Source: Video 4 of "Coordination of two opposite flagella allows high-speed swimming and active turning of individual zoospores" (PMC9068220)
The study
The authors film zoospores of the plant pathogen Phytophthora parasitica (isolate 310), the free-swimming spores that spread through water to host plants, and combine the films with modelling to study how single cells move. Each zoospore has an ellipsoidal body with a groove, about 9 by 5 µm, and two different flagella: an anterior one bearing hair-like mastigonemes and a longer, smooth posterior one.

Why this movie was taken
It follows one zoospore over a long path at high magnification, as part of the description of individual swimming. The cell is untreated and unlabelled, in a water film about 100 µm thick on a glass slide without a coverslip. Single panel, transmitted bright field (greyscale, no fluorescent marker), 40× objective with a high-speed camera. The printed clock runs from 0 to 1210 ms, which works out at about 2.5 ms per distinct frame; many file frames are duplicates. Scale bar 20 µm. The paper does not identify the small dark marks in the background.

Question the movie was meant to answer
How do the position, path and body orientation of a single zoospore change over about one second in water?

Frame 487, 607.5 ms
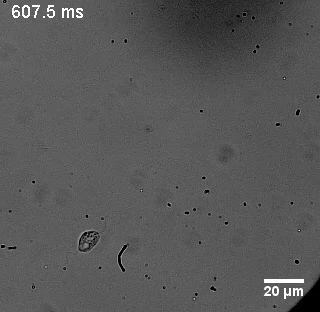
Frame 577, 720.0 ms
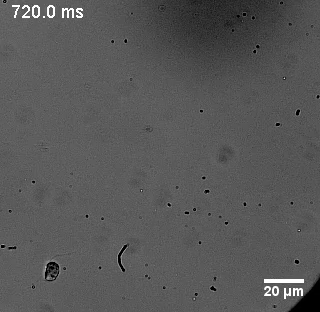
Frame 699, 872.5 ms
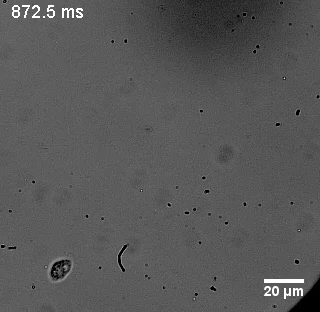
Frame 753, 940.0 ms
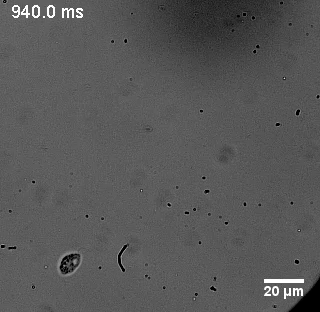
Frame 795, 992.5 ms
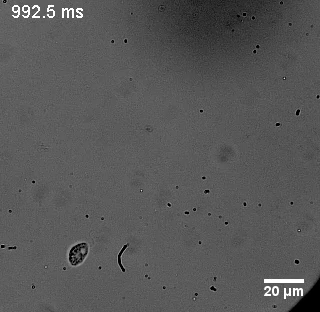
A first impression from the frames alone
Posterior flagellum lies nearly straight and still while the body turns beneath it. Seen in frames: around 720 to 745 ms it is a thin, almost straight thread along the old course, leaving the body at an angle, whereas at 555 to 655 ms it was clearly bent. This does not look like a rudder swept to steer. Inference: it is switched off in the turn, and the anterior flagellum supplies the torque. Whether it stops before, with or after the anterior waves is unresolved and would show whether one signal controls both.

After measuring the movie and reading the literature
Rear flagellum stops while the spore turns
When this swimming spore pivots, its rear flagellum stops visibly waving and trails as a nearly still thread while the body swings round, which the paper itself reports from two other films.

Two tests the claim needs could not be run: three-dimensional imaging of the rear flagellum, and turning by cells that lack it. That the front flagellum supplies the torque, and that a signal switches the rear one off, are therefore untested here.

What is seen holds. A Phytophthora zoospore has one flagellum in front and one trailing. As this cell pivots, the trailing one draws a zigzag in an angle-against-time plot until about 712 ms and a smooth line from about 715 to 747 ms. Its median frame-to-frame jump falls from 14° in the run and 6° just before the turn to 1° (715-735 ms, 8 steps), with similar contrast. Meanwhile the body axis turns 55-70° and the thread's angle drifts by about 5-10°.

The description needs trimming. The thread is arched before it straightens, lies at 11-20° rather than along the 38° course, and fades at about 745 ms. A straightness measure did not differ over the whole pivot, and the noise-only sector also became quieter then, though only to 5°.

The loss of the rear wave appears in 3 of 3 resolved turns: here and in Videos 5 and 6, where it restarts afterwards. Tracking agrees: mean jump 5.6° before and 1.4-1.7° in the turn in Video 5 (r = 18 px), and 7.2° then 3.6° before and 1.0-1.6° in the turn in Video 6 (r = 22 px). Two results count against leaning on that number. An earlier straight run in Video 5 is as low (1.9°), so a weak in-plane beat also occurs outside turns, and at r = 17 px (Video 5) and r = 18 px (Video 6, in part) the measure does not separate turn from run. Small out-of-plane beating is therefore unlikely but not excluded, and I put true arrest at about 88%. Video 2 does not resolve flagella.

On order, the rear stop, the change in the front beat and the start of rotation lie within roughly 5 ms in the two faster films, read by eye, with no consistent sequence.

The paper already reports the finding: the posterior flagellum stops instantaneously, marks the start of the turn, stays immobile and stretched, and is not a rudder, while the anterior switches to power and recovery strokes (Figure 4). The other figures, all opened, do not show it. Video 4 is captioned only as a straight run and a 180° turn, so this cell is one more example. The nearest other paper opened describes P. infestans tumbling through flagellar desynchronization.

Verdict: a real observation, already a headline result of its source.

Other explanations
(a) Small-amplitude or out-of-plane beating in the pivot: about 9%. For: 2D view; tilt; fading after 745 ms; a low in-plane signal also occurs in a straight run of Video 5. Against: smooth for tens to hundreds of ms in Videos 5 and 6 with good contrast and no ripple. A 3D test cannot be run on these films.
(b) Active rudder (held bend): about 3%. For: the thread is arched at onset and drifts as the body turns. Against: about 5-10° of thread drift against 55-70° of body turn; the paper rejects it. A static bend with no torque cannot be excluded.
(c) Aliasing at 2.5 ms: under 1%; the same sampling shows the beat just before and the faster films agree.
(d) Frozen frames: excluded; body rotates from frame to frame.

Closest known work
PMC9068220 (source, opened; nearest): same finding, species and setup, in Videos 5 and 6; this is one more cell, so nothing substantive is left as new. PMC11554144 (opened, passages; figures not seen): P. infestans tumbles through 'flagellar desynchronization' (S3 Fig), in line with P. parasitica; the passages read do not specify posterior arrest. PMC7718214 (opened, passages): review of flagella and thrust; no turning arrest in the passages read. Carlile 1983 (rudder) and Morris et al. 1995 (re-orientation relative to the posterior flagellum) are known only through the source's citation; not opened.

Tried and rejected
Path tracing for straightness: reliable only at about 720-727.5 ms, no difference over the whole pivot. Jump measure at r = 21-25 px in Video 4: same direction but with outliers. Jump measure as a turn-specific marker: rejected, since an early straight run in Video 5 is as low. Jump measure at r = 17 px (Video 5): uninformative; at r = 18 px (Video 6): mixed. Automatic arrest timing: spoiled by noise, so read by eye. Frame-difference duplicate test: uninformative under noise. Literature on other stramenopiles: nothing closer.

